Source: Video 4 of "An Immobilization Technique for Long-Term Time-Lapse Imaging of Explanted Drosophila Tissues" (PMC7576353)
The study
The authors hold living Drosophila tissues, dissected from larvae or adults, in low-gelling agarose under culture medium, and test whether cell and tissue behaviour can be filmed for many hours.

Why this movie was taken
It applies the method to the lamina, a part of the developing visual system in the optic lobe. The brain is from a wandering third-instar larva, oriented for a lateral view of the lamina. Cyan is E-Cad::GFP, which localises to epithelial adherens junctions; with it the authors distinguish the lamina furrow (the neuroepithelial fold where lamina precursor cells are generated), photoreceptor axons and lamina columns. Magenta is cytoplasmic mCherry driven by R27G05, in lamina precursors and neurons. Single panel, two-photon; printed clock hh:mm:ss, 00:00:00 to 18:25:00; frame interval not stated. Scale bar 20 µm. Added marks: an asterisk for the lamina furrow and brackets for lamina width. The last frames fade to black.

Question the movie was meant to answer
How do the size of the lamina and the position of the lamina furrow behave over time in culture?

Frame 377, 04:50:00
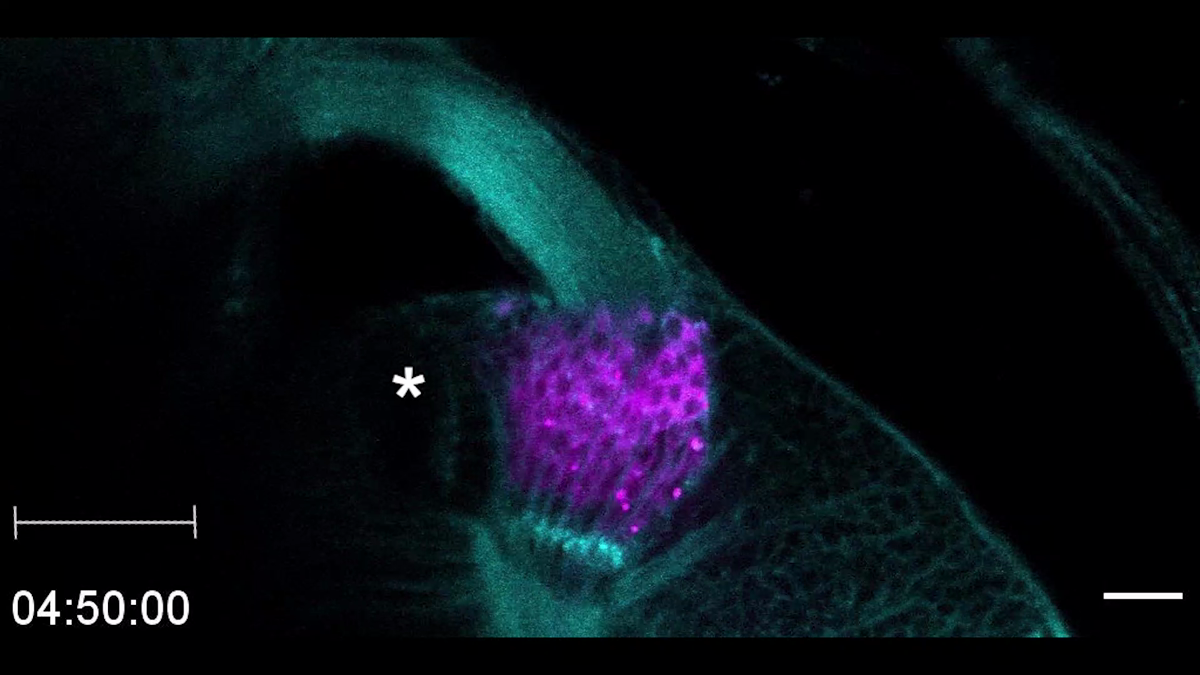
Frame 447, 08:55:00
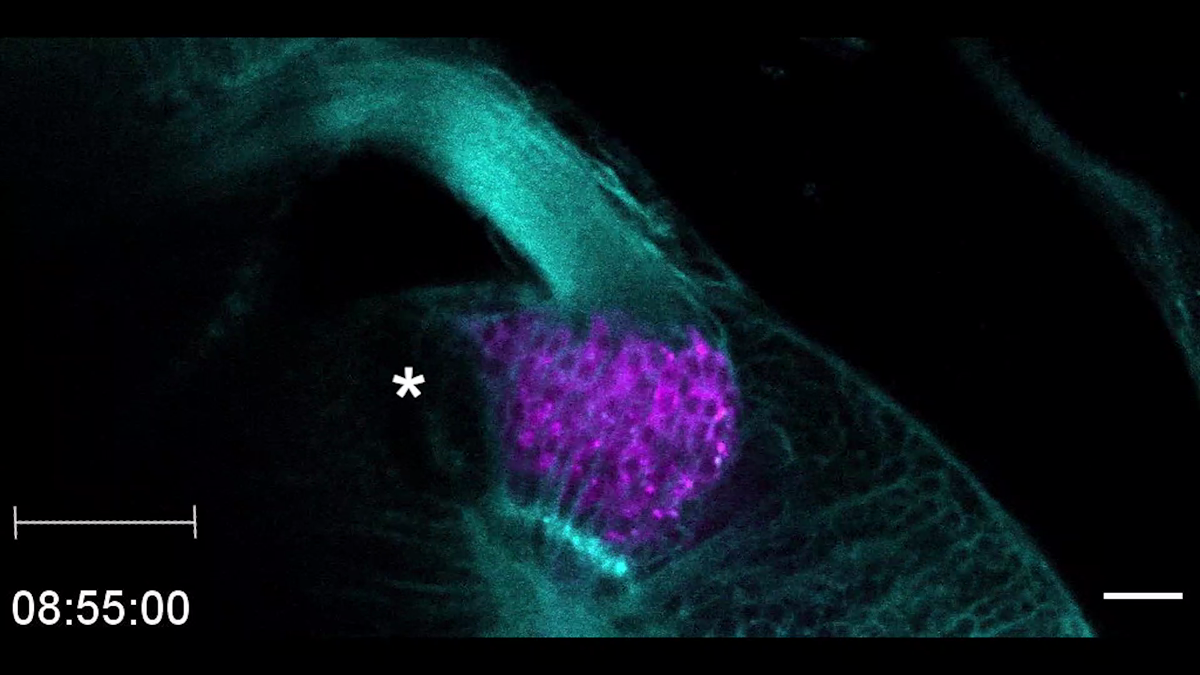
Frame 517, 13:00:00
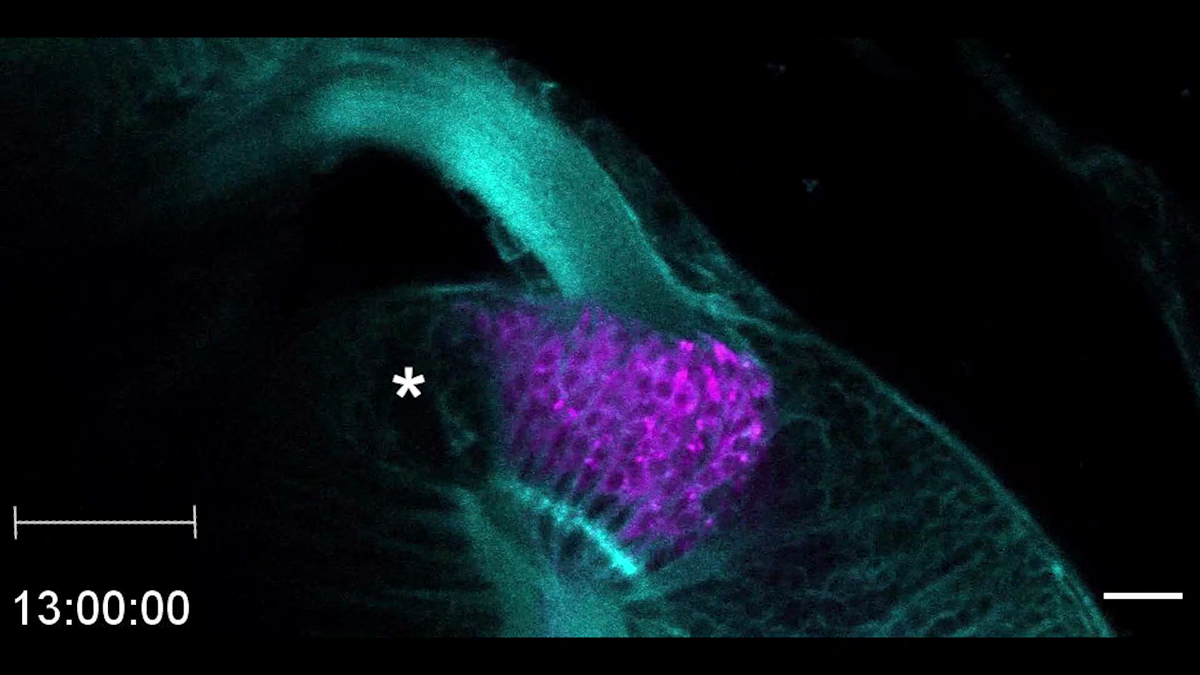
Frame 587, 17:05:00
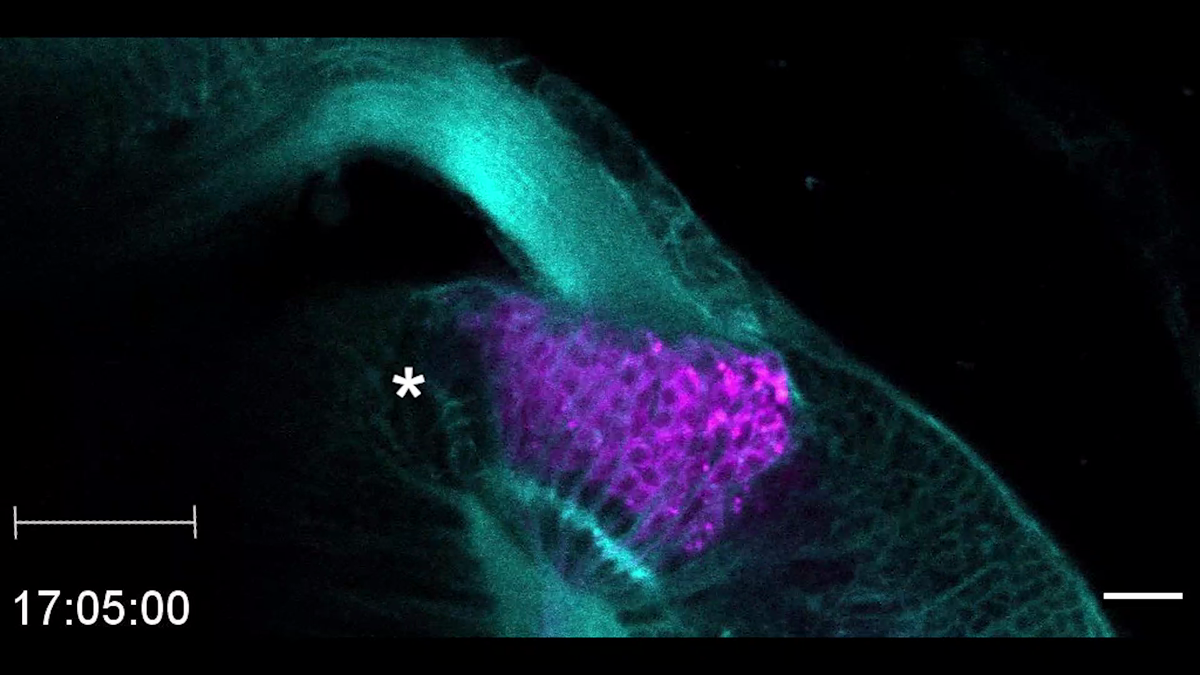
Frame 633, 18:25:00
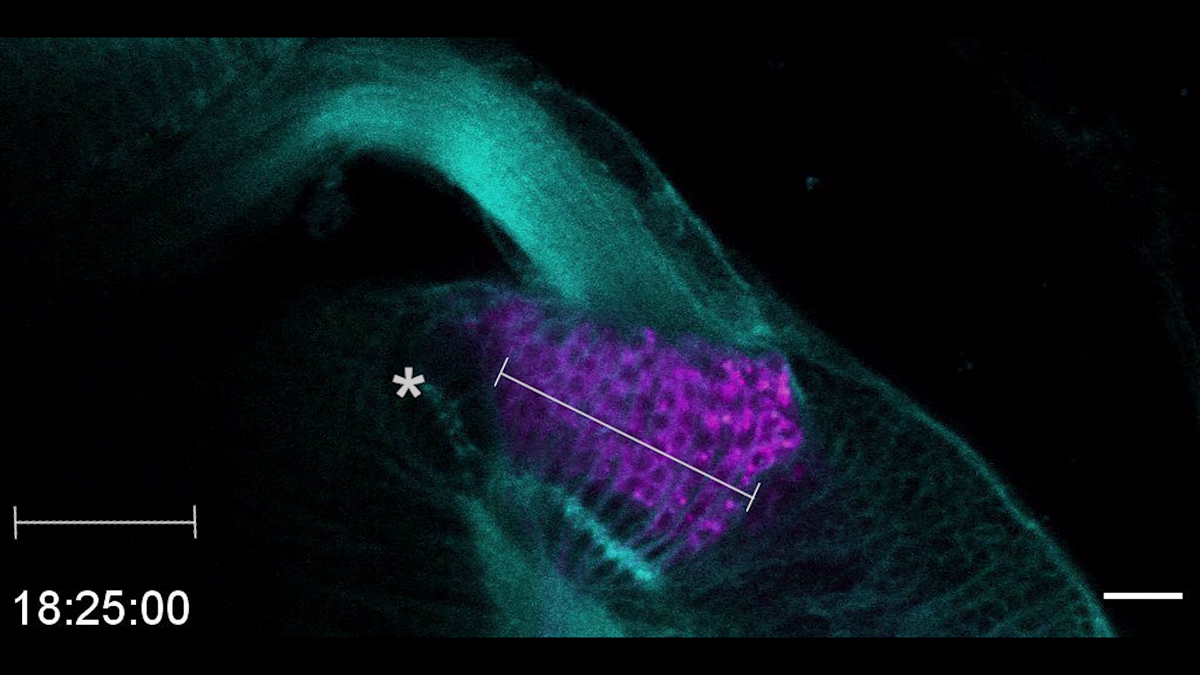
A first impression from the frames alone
A layer of E-Cad-outlined cells or compartments builds up outside the photoreceptor axon bundle. The notes do not explain this structure. Seen: the outer edge of the stalk is thin and nearly bare in the first hours. A bright E-Cad spot sits on it at 04:00, and one lies near the lamina corner at 04:50. Looped outlines fill that corner by 05:45-06:40, and bright streaks shift along the stalk at 07:35-10:25. From about 12:00 a continuous layer of large, dark-centred compartments lies between the axons and an outer envelope. It is roughly 10-15 µm thick by eye and includes one rounded outline of about 10 µm at 16:00. The shapes change between sampled frames while the axon bundle beneath keeps its course, so this layer is among the most dynamic parts of the explant. Known: optic stalks are wrapped by surface and carpet glia, and glia migrate along them. Inference: stalk glia may be migrating, swelling or reorganising as the animal would approach pupariation. Attached haemocytes, or a sheath swelling in culture, are also plausible. The layer could also matter to the main result, because swelling at this corner could deform the older lamina edge.

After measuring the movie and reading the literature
Optic stalk sheath thickens on one side
In one film of a cultured fly-larva brain, the thin covering on one side of the nerve stalk from eye to brain becomes a layer about 11-15 micrometres thick, made of shifting cell-like compartments, over 18 hours; one optical plane cannot tell true growth from a slow change in which part of the stalk is seen.

Whether this layer grew or merely came into view cannot be decided here: the z-stack that would tell is not available, and no glial marker was imaged. What follows rests on one explant, in one plane.

The axons that carry vision from the fly eye reach the brain in a stalk wrapped by glia. In this movie a layer of E-Cad-outlined compartments appears on the outer side of that stalk. It is real in the pixels: at 3 of 3 main positions the sheath goes from about 4 µm, including edge blur, to 11-15 µm. Its envelope moves out 14-16 µm. Part of that is movement of the axon bundle, whose outer edge shifts 5-8 µm and whose width rises by 2-5 µm. The inner sheath gains at most about 2 µm. The change starts at 2.5-3 h, before the reader's first frame. The spots, loops, streaks and rounded compartments are all there.

The account I find slightly best is that existing sheath glia are rearranged into a thicker layer while the envelope and the brain surface move outward together. That the compartments are glia is inferred from anatomy: published work describes the larval stalk as a single-layer tube of surface glia.

Several measurements go against this or limit it. The lamina's area is flat from 2 to 6 h, while the envelope covers about half its displacement, so lamina growth is not the early driver. In those hours the tissue shifts as a whole, by up to 16 µm. Two particles in the gel change brightness in opposite directions, as a small axial shift would give. The authors list a drift-correction plugin without saying where it was used. A slow change of optical section is therefore almost as likely. Against it, one particle stays visible throughout, the bundle keeps nearly its width, and the outlines reshape within tens of minutes.

Cells arriving along the stalk are less likely, though not excluded: one bright element travels about 15-20 µm away from the lamina, and the lowest position reaches half its displacement about 2 h before the others. Swelling in culture is also less likely: the brain capsule stays thin at the farther of two sites, but thickens near the corner. Blood cells are unlikely.

Of four other movies opened, none shows this flank usefully. Figure 3C prints the layer at 18 h without mention. Glia have been filmed in cultured eye discs; I found no time course of stalk-sheath thickness in a limited open-access search. The idea that the layer deforms the lamina edge is not supported.

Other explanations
1. Change of optical section (z drift, stalk tilting or rolling), about 38%. For: whole-tissue shift of 16 µm over 1-6 h, covering the onset; two particles outside the tissue change brightness in opposite directions (A 2212 to 501-629, B 0 to 4165); the line at upper right fades; Correct 3D Drift and Bleach Correction are listed, without saying for which movies. Against: particle A stays detectable throughout, so drift relative to the gel is probably a few µm; bundle width changes by only 2-5 µm; inner sheath gains at most about 2 µm; outlines actively reshape. Tissue turning within the gel is not excluded.
2. Cells arriving along the stalk, about 10%. For: one bright element travels about 10 µm/h away from the lamina; the lowest position reaches half its displacement earlier (4.8 h, against 6.9 and 6.7 h), so the layer may fill from the lamina end. Against: the first opening is near-simultaneous by eye; only 1 clear moving event; glial influx from the stalk into cultured eye discs is small (8% of 42 new glia).
3. Swelling or injury of the sheath in culture, about 8%. For: rounded dark compartments; the brain surface near the corner also becomes double or thicker from about 13-14 h. Against: the capsule at the farther site stays thin (1 of 2 sites); inner sheath hardly changes; lamina area rises later, to 3049 µm2 at 18 h. Untested without a viability marker.
4. Attached haemocytes, about 2%. Against: none seen arriving; the layer lies under a smooth envelope. Untested with a marker.
The reader's idea that the layer deforms the older lamina edge is not supported: co-movement (level r 0.97) gives no direction of cause.

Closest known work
Nearest: PMC7595039 (opened). Same: the optic stalk, cited as a single-cell-layer tube of distinct NP4702-positive surface glia inside basement membrane, which stay in the stalk. Different: no time course of sheath thickness in the passages read. What is left as new is only the apparent 18 h thickening and tiering on one side, in one explant.
PMC5042436 (opened): 18 h ex vivo culture and live imaging of retinal basal glia dividing and migrating in the eye disc. Same kind of behaviour; different place.
PMC6107658 (opened): live imaging of axons in the stalk and wrapping-glia extension in culture. Same stalk; measures axon position, not sheath thickness, in the passages read.
Seen in search only, not opened: PMC8722191, PMC6449730, PMC9507125. FAK56 in stalk surface glia and the eye-disc origin of lamina surface glia are recalled leads, not tests; PMC7595039 itself disputes one version of the latter.

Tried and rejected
Time 0 as baseline: bundle saturated. Intensity as a measure: bleaching, and a bleach-correction plugin is listed. Inner sheath at the lowest position after 7 h: tissue meets the stalk. Directed migration from the kymograph: 1 event. Simultaneous opening as a strong argument against influx: weakened, half-times differ by about 2 h. Lamina growth as driver: weakened, area flat 2-6 h. Level correlation as proof of cause: difference correlation only about 0.5. My earlier wording that the bundle does not follow: withdrawn, its edge moves 5-8 µm. Movie 8 as a repeat: saturated projection.

